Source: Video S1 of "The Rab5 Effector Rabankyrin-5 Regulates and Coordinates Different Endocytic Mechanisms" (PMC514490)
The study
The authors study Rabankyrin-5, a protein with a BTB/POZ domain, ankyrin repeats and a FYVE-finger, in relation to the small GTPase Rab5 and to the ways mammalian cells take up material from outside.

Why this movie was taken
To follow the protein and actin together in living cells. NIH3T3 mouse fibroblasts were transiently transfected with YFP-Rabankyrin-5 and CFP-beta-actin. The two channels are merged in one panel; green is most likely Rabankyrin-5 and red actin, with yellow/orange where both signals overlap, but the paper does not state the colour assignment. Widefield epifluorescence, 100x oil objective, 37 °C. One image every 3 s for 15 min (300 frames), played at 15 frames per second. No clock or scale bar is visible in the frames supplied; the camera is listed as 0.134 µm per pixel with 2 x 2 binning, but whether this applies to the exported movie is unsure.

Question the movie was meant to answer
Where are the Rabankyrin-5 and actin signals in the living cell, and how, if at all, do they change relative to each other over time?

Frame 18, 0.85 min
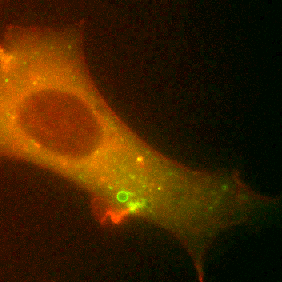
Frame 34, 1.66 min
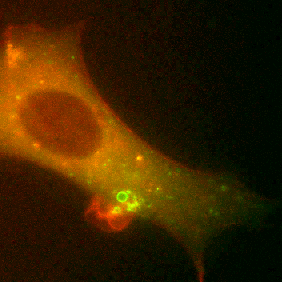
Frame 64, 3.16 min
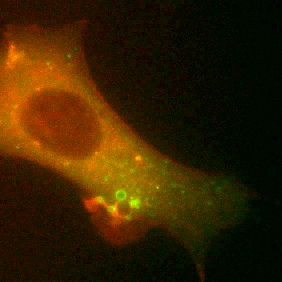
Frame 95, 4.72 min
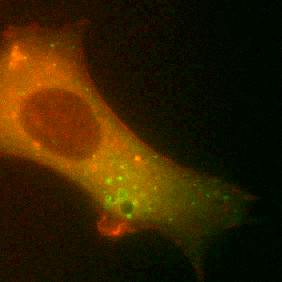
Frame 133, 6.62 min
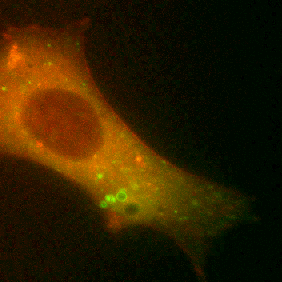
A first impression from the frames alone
Rabankyrin-5 leaves the new vacuole and its adjoining endosome cluster over the same interval, but not the small rings on the other side. Frames: at 3.81 min the vacuole has a bright full rim with a bright cluster against it. At 4.26 min both are weaker, and at 4.67 min the rim is largely gone and the cluster is reduced to little more than diffuse signal, while small rings and puncta a short distance away remain visible. The cluster had been present since 0.00 min. The notes treat only the vacuole's loss. Inference: the cluster may have been consumed by fusion into the vacuole and its coat then shed, or one local change (loss of Rab5-GTP or PI3P) may strip membranes that are in contact. A local focus change or dispersal of the cluster could mimic this.

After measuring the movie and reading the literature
Vacuole and neighbouring endosome cluster dim together
In one event in one mouse cell, the endosome protein Rabankyrin-5 faded from a new fluid-filled vacuole and from a clump of vesicles beside it over about the same half-minute, while other small vesicles next to the vacuole stayed visible but mostly dimmed too; whether the two losses share a cause was not tested.

This is one event: one vacuole and one endosome cluster in one cell. Whether the two losses share a cause could not be tested, because there is no Rab5, PI3P or membrane probe, no depth series and no second movie.

A macropinosome beside the ruffle takes on Rabankyrin-5 suddenly and gives it up within about a minute. It is first visible as a hole with an actin edge. Its rim rises from the cytosol level to its peak between frames 66 and 72 and is nearly gone by 92, and the signal over its centre rises and falls with it. The hole keeps its radius in the actin channel and never becomes green again. That is loss of coat, not of focus.

The clump on its right flank is steady while the vacuole gains coat (94 then 89 grey levels) and then falls to 38. Half-loss comes at frame 81 for the clump, 83 for the rim and 84 for the core; a wider disc that includes some rim puts the clump at 87-88. The rim's gain did not raise the clump reading, so halo is not the reason, and the clump did not feed the rim.

The other half of the claim, that the small rings are spared, is only partly right. The abutting upper ring loses almost half its contrast and regains it, though its brightness stays lower. A touching bud halves but remains distinct to about frame 97. The left ring gave opposite answers in two measures. Contact therefore does not strip membranes outright, yet something regional, or a small local movement in depth, accompanies the event. Perinuclear sharpness is flat, but another statistic dips. The clump also breaks into fainter pieces, so dispersal may explain part of its loss.

Coincidence is not far-fetched. Elsewhere in the cell 60 of 284 stable bright patch-windows (21%, overlapping) lose half their signal in a comparable time, 1 of 12 at the moment of the event. I lean towards two neighbouring ordinary events, at under even odds.

The paper already says that new vesicles shed Rabankyrin-5 before apparent regurgitation; its figure jumps from 93 to 576 s and omits the loss. Later work shows Rab7 vesicles surrounding and fusing with macropinosomes as Rab5 leaves, and Rabankyrin-5 arriving after a Phafin2 pulse. What is left is a single unreplicated co-loss from a neighbouring cluster.

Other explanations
1. Dispersal of the cluster, or a local shift in depth: about 25%. For: cluster breaks into fainter ring-like pieces and haze at f86-93, a tubule leaves at f84; puncta measures to its right rise modestly, 1035 to 1447 and 2.84 to 3.39; bud and upper ring dim too. Against: the puncta rise is not sustained (779 at f96); perinuclear sharpness flat; cluster does not reappear by f120. It cannot explain the vacuole.
2. Regional fall in Rab5-GTP, PI3P or another local release signal: about 20%. For: near-simultaneous losses; partial dimming of bud and upper ring. Against: bud and abutting upper ring keep coat, so contact alone is not sufficient; the paper found the protein did not readily leave membranes when PI3-kinase was inhibited. No probe: untested.
3. Cluster consumed by fusion into the vacuole while it sheds: about 10%. For: adjacency; the protein promotes endosome fusion. Against: cluster unchanged during the rim's gain; hole radius 6.0 px throughout f77-97, though a small membrane addition would not show. The version in which the cluster feeds the rim's gain is not supported.
4. Rim halo faking the cluster's loss: rejected; rim gain did not raise the reading.
5. Bleaching: rejected as the cause; cytosol near 107 throughout f62-106.

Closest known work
Nearest: PMC514490 (source, opened) reports the vacuole's shedding in this movie; the cluster's loss in step is what is left, n=1.
PMC8980073 (opened, Dictyostelium): small vesicles surround a new macropinosome 25-30 s after closure and fuse with it as Rab5A is lost. Same: adjacent vesicles plus early coat loss. Differs: those vesicles are Rab7-positive and fuse; here the neighbours carry a Rab5 effector and dim.
PMC8590015 (opened): Rabankyrin-5 arrives after the first Phafin2 pulse (n=12); touching vesicles may not fuse at first; without Phafin2 many macropinosomes collapse and likely re-fuse with the surface. No neighbour co-loss in passages read.
PMC2726762 (opened): Rab21 resides transiently on macropinosomes, lagging Rab5 and before Rab7. No neighbour loss in passages read.
PMC8325962 (opened): JIP4 joins as macropinosomes become Rab5-positive; no neighbour loss in passages read.
PMC9359993 (abstract only): kiss-and-run of Rab5 vesicles with sorting endosomes.

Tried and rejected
Cluster feeding the rim's gain; halo; bleaching. Whole-field defocus not supported, with the contrary a check dip noted. The lower-left rim fit failed and was dropped. The f60 cluster step in a check comes from a mask change and is unused. LoG tracking of the upper ring was imprecise, so it was refitted. My first reading that the bud stays bright was too strong: it roughly halves. Base rate tested two ways; the first did not flag the cluster, the second did.

